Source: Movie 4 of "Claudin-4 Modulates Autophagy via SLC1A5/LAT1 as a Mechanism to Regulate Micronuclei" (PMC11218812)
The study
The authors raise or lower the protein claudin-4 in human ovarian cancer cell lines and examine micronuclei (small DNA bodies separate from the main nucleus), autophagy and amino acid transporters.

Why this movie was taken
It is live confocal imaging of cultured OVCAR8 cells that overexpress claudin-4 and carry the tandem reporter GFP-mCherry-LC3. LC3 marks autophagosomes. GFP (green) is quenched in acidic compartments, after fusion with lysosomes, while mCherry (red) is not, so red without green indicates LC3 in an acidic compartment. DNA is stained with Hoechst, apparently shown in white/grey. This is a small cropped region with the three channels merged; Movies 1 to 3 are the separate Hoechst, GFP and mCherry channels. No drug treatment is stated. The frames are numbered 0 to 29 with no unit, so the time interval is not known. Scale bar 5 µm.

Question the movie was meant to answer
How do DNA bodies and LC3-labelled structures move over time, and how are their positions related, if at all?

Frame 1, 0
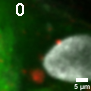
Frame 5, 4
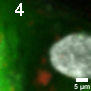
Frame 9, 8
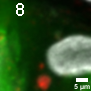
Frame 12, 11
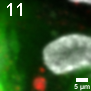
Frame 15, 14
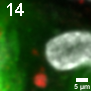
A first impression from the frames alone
A whole DNA disc persists inside a GFP-poor LC3 compartment with no visible digestion. Seen: a Hoechst disc about 5 µm across stays centred on the large mCherry body in every frame, including when the pair moves independently of the nucleus (frames 9-12, 22-26). GFP is lower inside it than in the surrounding cytosol. Known: tandem LC3 loses GFP signal in acidic compartments, where lysosomal DNase would be expected to degrade DNA. Inference: the compartment may be acidic but slow at degrading DNA, recently filled, or still separated from the chromatin by an intact micronuclear envelope. A lasting, stalled DNA-bearing autolysosome would be more informative than simple colocalisation, because it could store DNA out of reach of cytosolic sensors. The unknown time interval limits how strong 'persistent' is.

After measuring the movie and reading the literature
DNA-bearing LC3 body brightens; digestion cannot be judged
In the one cell filmed, a 5 µm DNA-stained body stays together with a red, GFP-poor autophagy compartment in all 30 frames, as the paper itself shows; but its DNA stain rises about 3.6-fold, so the movie cannot tell whether its DNA is being digested, stored or only stained late.

What is untested comes first: no lysosome, pH, lamin or histone marker, z-stack or frame interval exists for this movie, and the evidence is one body in one cell. The other three movies are channels of the same field, so nothing here repeats.

The body is a micronucleus-sized, Hoechst-stained disc beside the nucleus of an OVCAR8 cell expressing tandem LC3. The first reader proposed a stalled, DNA-bearing autolysosome.

The association is real. In 30 of 30 frames the Hoechst and mCherry centres lie within about 0.46 µm, the structures are about 5 µm wide, and they move together relative to the nuclear tip. mCherry is centre-bright in 30 of 30 frames, unlike a simulated shell, so red protein seems mixed with the DNA-stained volume (inference, limited by resolution).

GFP is lower inside in 30 of 30 frames, but only marginally in frame 1 (0.96), and it never falls below the nuclear level. Exclusion alone could explain that dip. Better evidence for acidity is that mCherry is concentrated 7-21 fold with no GFP excess, where an intact tag predicts at least 410 grey levels (assuming linear display). The compartment is probably, or was once, acidic.

'No visible digestion' fails. Hoechst in the body rises 3.6-fold (peak 4.1-fold) while the nucleus rises 1.1-1.2-fold and mCherry has no trend. Slow dye entry through extra membranes is my leading cause. Focus counts partly in favour of an artefact: nuclear edges sharpen over the first 13-16 frames and out-of-plane objects change. Against it, in frames 13-30 nuclear sharpness falls while the body's Hoechst keeps rising. In frame 1 the Hoechst/mCherry ratio (0.10) is close to that of small puncta (0.086), so the earliest signal may include bleed-through; the late 0.42 cannot. Puncta show no such rise (48 detections), a weak control. Chromatin unpacking or an engulfed fragment remain possible. Because stain was changing, DNA loss could be hidden, and 'stalled' has no time scale.

The source paper already presents this body: Fig. 2G kymographs and the Fig. 2H line scan, with text saying the autophagosome appears to enclose the micronucleus, and degradation inferred. The nearest independent paper opened, PMC10112964, shows micronuclei with LC3 and LysoTracker; DNASE2A-dependent clearance is in PMC6413746.

Conclusion: co-location is genuine and published; stalled digestion is not shown. What remains is one uncommented Hoechst rise with unknown cause.

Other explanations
For the Hoechst RISE (causes can combine):
1. Slow dye entry into a membrane-bounded body (about 40%). For: live Hoechst at 1 µM, no staining time or wash given; smooth flattening rise; nucleus nearly flat. Against: no direct test.
2. Focus or z-motion, with the DNA at a different height from the LC3 mass (about 20%). For: out-of-plane Hoechst objects change (lower-left patch 13 to 3, left edge 5 to 27); nuclear edge sharpness rises from 0.29 to 0.36 of nuclear intensity by f13-16 and correlates with body Hoechst overall (Spearman 0.40, p = 0.03); detrended Hoechst and mCherry co-vary (r = 0.57). Against: in f13-30 nuclear sharpness falls while Hoechst still rises (Spearman -0.80 against sharpness, +0.84 against time); mCherry has no trend; disc width and normalised edge sharpness are steady.
3. Chromatin becoming more stainable, or DNA arriving (about 20%). For: Hoechst/mCherry rises fourfold as GFP falls. Against: not separable from 1.
4. Hoechst trapped in acidic fluid without DNA, autofluorescence or mCherry bleed-through (about 15%). For: frame-1 ratio (0.10) is close to that of small mCherry puncta (0.086 in f1-10), so the earliest disc could be partly bleed-through. Against: 48 punctum detections show no time trend (Spearman -0.01; ratio 0.086, 0.046, 0.069 by thirds) while the body reaches 0.42. Small puncta are a weak control for a 5 µm body.
For the ORIGIN:
5. Engulfed apoptotic or cell fragment (about 25%). For: filled mCherry, 5 µm, tandem-expressing neighbour. Against: no engulfment seen; neighbour mCherry only about 20 grey levels.
6. LC3 body merely above or below the DNA (<10%). Against: co-centred and size-matched in 30 of 30 frames; no z-stack to close it.

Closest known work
Nearest: PMC11218812 (source, opened, checks, Fig. 2G-H): the same body. Same: co-movement and persistence. Differs: no statement found on the Hoechst rise or failed digestion.
Nearest independent: PMC10112964 (opened): mouse fibroblast micronuclei with DNA, GFP-LC3 and LysoTracker, so DNA-bearing acidic LC3 compartments are already known, with a real acidity marker. Differs: passages read show marker overlap, not one body followed over time.
PMC6413746 (opened): extranuclear DNA with LC3/LAMP1, degraded by DNASE2A; defective degradation raises innate signalling. Differs: perturbation in aged fibroblasts and mice.
PMC5596573 (opened): LC3 with micronuclei in renal carcinoma cells; chloroquine maintains micronucleus frequency. It cites Rello-Varona 2012 (not opened).
PMC3967805 (opened): LAMP1 and LC3 adjacent to micronuclei in HeLa and lens cells.
PMC11933925 (opened): LC3 protected in membrane-enclosed secreted micronuclei.
PMC11468280 (opened): live Hoechst imaging; no match for uptake or lysosome terms.
Left as new: only the uncommented Hoechst rise in this one body, cause unknown.

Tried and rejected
Common gain or additive black clipping as cause of the Hoechst rise: rejected (nucleus 1.1-1.2x, local surround +0-4, body +29-35 levels). Focus as sole cause: weakened, not excluded (f13-30 sharpness falls as Hoechst rises; but before that both rise). LC3 as a thin shell: not matched in 30 of 30 frames; the simulation would show a rim. GFP dip as proof of acidity: rejected, equals nuclear level. Bleed-through as the whole Hoechst signal: rejected late (0.42 against 0.05-0.09 in puncta), not in frame 1 (0.10). General lysosomal Hoechst build-up: no trend in 48 punctum detections. Faint Hoechst spots as dye-uptake control: unusable, contaminated by the nuclear edge. Repeated frames: none (consecutive mCherry differences 1.7 or more). My earlier statement that GFP is not lower inside throughout was too strong: it is lower in 30 of 30 frames, marginally in f1.

